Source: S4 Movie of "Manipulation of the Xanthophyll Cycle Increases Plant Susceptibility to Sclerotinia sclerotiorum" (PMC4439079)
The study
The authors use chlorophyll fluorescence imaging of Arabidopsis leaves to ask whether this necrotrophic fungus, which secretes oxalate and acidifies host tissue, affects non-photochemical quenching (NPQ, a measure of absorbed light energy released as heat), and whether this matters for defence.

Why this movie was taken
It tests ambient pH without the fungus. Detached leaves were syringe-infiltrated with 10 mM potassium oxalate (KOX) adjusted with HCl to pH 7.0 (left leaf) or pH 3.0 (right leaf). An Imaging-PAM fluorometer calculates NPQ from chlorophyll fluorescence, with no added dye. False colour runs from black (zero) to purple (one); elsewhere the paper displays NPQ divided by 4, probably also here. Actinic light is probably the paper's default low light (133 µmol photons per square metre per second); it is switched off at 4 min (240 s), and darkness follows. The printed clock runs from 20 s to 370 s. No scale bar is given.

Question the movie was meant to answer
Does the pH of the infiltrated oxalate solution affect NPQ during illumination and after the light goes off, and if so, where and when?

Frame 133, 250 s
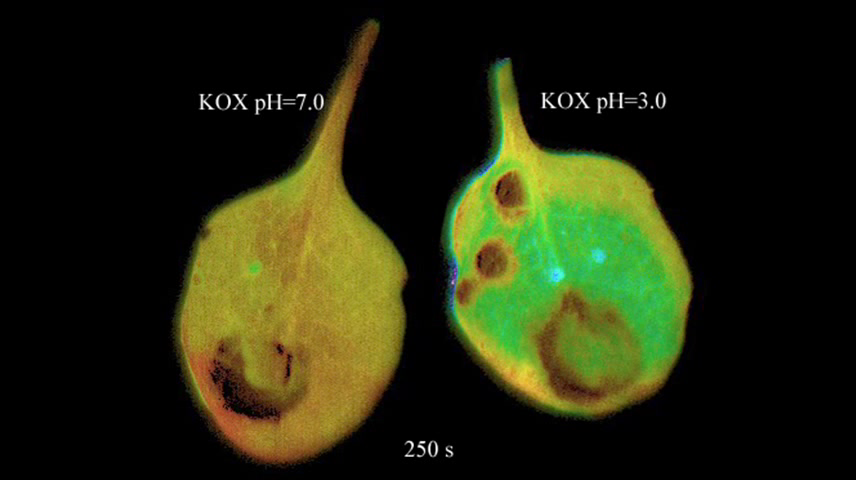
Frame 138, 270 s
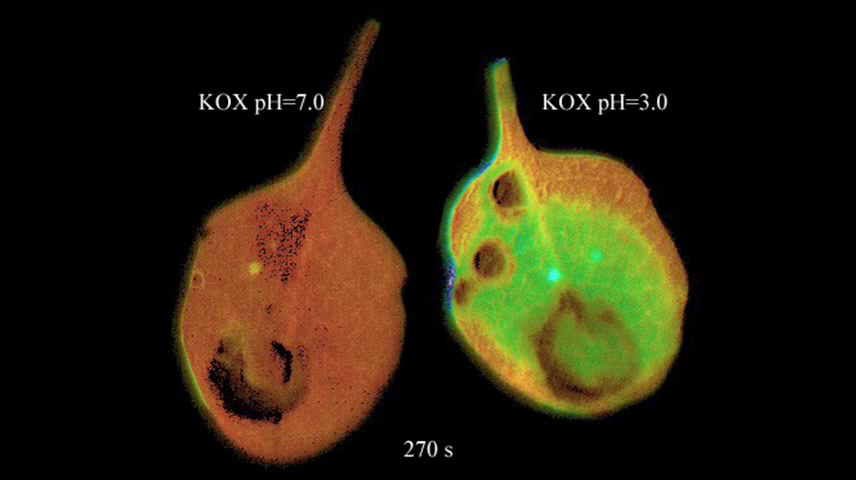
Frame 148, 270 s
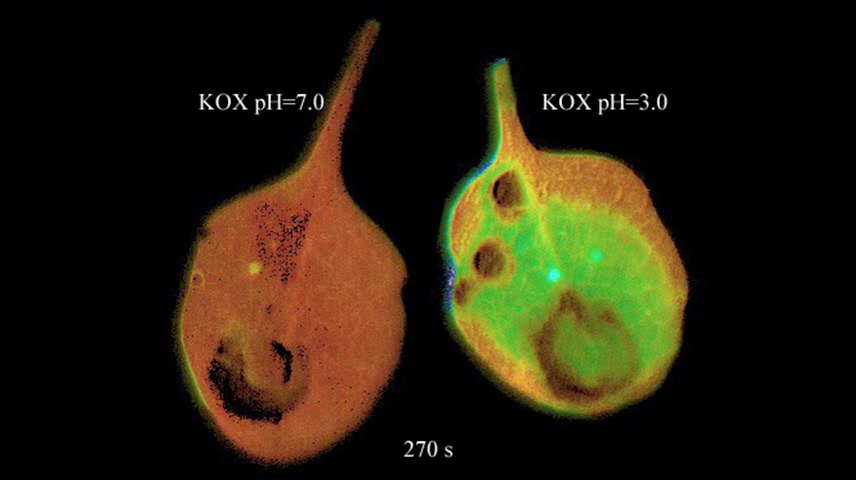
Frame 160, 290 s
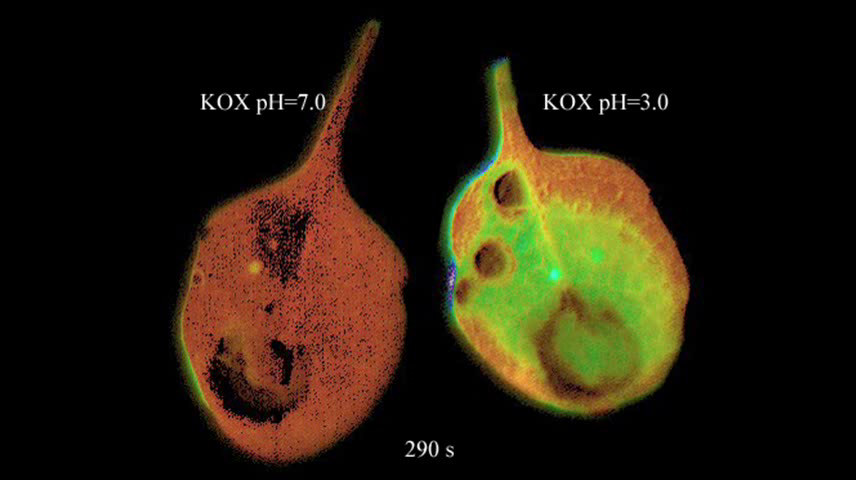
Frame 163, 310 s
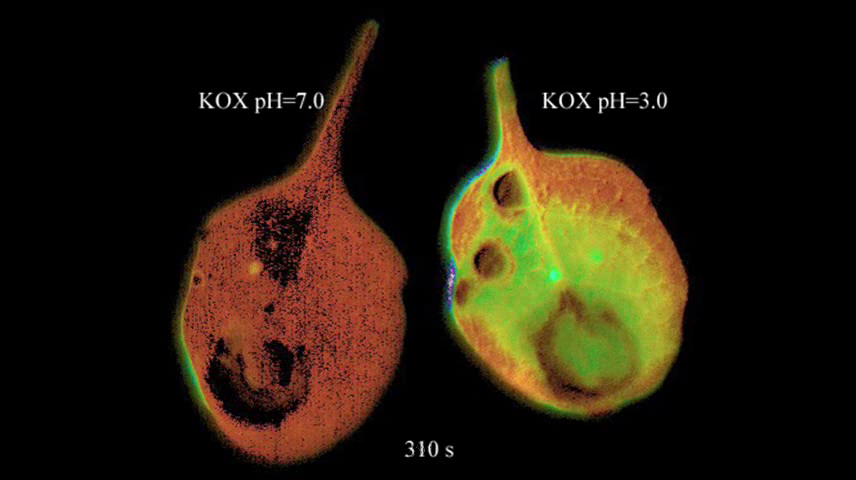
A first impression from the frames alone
Two similar marks drift in opposite directions in darkness depending on pH. Seen: tissue inside the pH 7.0 crescent builds moderate NPQ in light, then zeros spread through it from 270 to 370 s, even after the main blade has reached its floor. Tissue inside the pH 3.0 ring keeps or slightly gains NPQ over the same period. Inference: if both marks come from syringe pressure, mechanical injury alone cannot set the dark behaviour. At pH 7.0 maximal fluorescence keeps recovering, perhaps past a reference lowered by recent wounding, whereas acid may prevent that recovery. This pairs the same probable insult with two pH values inside the movie.

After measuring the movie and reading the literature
Similar leaf marks recover at pH 7, not pH 3
In one leaf per pH, tissue inside two syringe-like marks held similar heat-dissipation readings in light, then in darkness fell to zero at pH 7 but stayed flat at pH 3; this extends the acid effect the paper already reports and cannot separate pH from severity of injury.

Two leaves, one given neutral and one acid oxalate, each carry a dark syringe-like mark around brighter tissue. The first reader saw the enclosed tissue drift in opposite directions after the light went off. There is one mark per pH, and none in the paper's three other movies, so nothing below has a replicate.

The difference is real in the pixels. In the pH 7 interior 20 of 20 tiles fall; in the pH 3 interior 16 of 16 hold and none clearly rises. The small pH 3 gain, about six hue degrees by 250 s, is given back. So it is a fall against a plateau. At pH 7 zeros keep spreading, to about half the interior at 370 s, after the blade has nearly settled.

Dim pixels do not explain this. Pixels matched for starting colour and brightness end 45% zero at pH 7 and 0% at pH 3. Movement is a weaker rival that I cannot dismiss: a false rim shows that the pH 7 leaf moves as zeros spread, yet simple shifts fit poorly or wipe out half of the pixels that stayed positive. An unmarked basal sector also reaches zero, so zeros are no signature of injury. They most likely mean that maximal fluorescence reached its stored reference; drying, tilt or recovery could each do that. Syringe infiltration bends tobacco leaves and lowers photosystem II efficiency.

Several measurements go against a simple acid-locks-injury story. The two interiors match only roughly at the start (medians 65 and 80). The infiltrated pH 3 blade relaxes in 25 of 25 tiles, and the pH 3 dark ring itself partly declines: 30 of 90 tiles across the whole mark fall. Two other pH 3 dark spots hold their colour but gain some zeros. Of three infected-lesion boxes in S2 and S3 Movies, only one holds in darkness.

The plateau fits the paper's conclusion that acid oxalate slows relaxation, perhaps with damage added; S2 Fig shows that inhibitor-treated tissue can also fail to relax, and S3 Fig that low pH lowers ATP synthase activity with or without oxalate. That cause is inferred. Whether pH alone decides the outcome for equal injury is untested: nothing records how the marks arose, and one is a crescent, the other a ring. The paper plots one average curve per pH and, in the passages read, ignores the marks. What is left as new is a single unreplicated contrast. Standard wet and dry presses at several pH values, with raw Fm, would settle it.

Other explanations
A. First reader: equal insult, pH alone sets whether Fm recovers. For: brightness- and start-matched pixels diverge. Against: 1 leaf per pH, cause of marks undocumented, crescent v ring, pH 3 ring declines. About 25%.
B. Unequal injury or retained dose explains the difference. For: mark shapes differ. Against: nothing decisive. About 35%; overlaps with acid plus damage.
C. Misregistration. For: a false high-NPQ rim grows at the pH 7 lower left edge (0, 172, 496, 679, 663 px, 290-370 s) as zeros spread, so movement is real. Against: translation correlates with zeros at r = 0.38-0.40, its best fit lying at the search limit (straight up), below brightness alone (0.53-0.67). Left-plus-down shifts fit best in a check. Rightward shifts, which the rim suggests, recall up to 74% but with 51% false positives and again at the search limit; requiring a 10% gain, recall 38%, false 15%. Not excluded as a contributor; about 15% as main cause of zeros.
D. Drying or tilt of infiltrated tissue raises fluorescence. For: unmarked basal sector clips too; infiltrated tobacco leaves bend and lose solvent (PMC11752493). Against: no raw fluorescence to test. About 35% as main cause of zeros.
E. Dim-pixel noise. Against: matched brightness gives 45% v 0% zeros. About 5%; it remains plausible in the dark band itself.

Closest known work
Nearest: PMC4439079 (source, opened, passages): acid KOX slows NPQ relaxation. New here is only the mark-interior contrast, n = 1 per pH. Nearest outside paper: PMC11752493 (opened, passages): needleless syringe infiltration of tobacco at pH 5.6 lowers Fv/Fm, makes NPQ more variable and bends leaves; it also inspects the pressure circle for viability. It differs in species, one pH and, in the passages read, no dark-relaxation images of the circle. PMC11435138 (opened, passages): pressing tomato stems raises leaf NPQ at 4 h; Fm falls at 12 h, recovers by 36 h; no pH test. PMC4956672 (opened, passages): burn signals in pea lower ATP synthase activity, acidify lumen, raise NPQ; no pressed or infiltrated tissue. Nine searches found no paired pH press marks; the index is limited.

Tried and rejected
'Slight gain' at pH 3: 0/16 tiles rise >10, 200 placements net 0. Dim pixels as cause inside the marks: rejected by matched pixels. Zero threshold as cause: rejected for the interior, four thresholds. Zeros specific to the mark: rejected by basal sector. Translation as full explanation: poor, not excluded as contributor. Support from infected lesions: my earlier wording was too strong; 1 of 3 boxes. The movie is held and sometimes jittered stills, so only 15 usable time points.

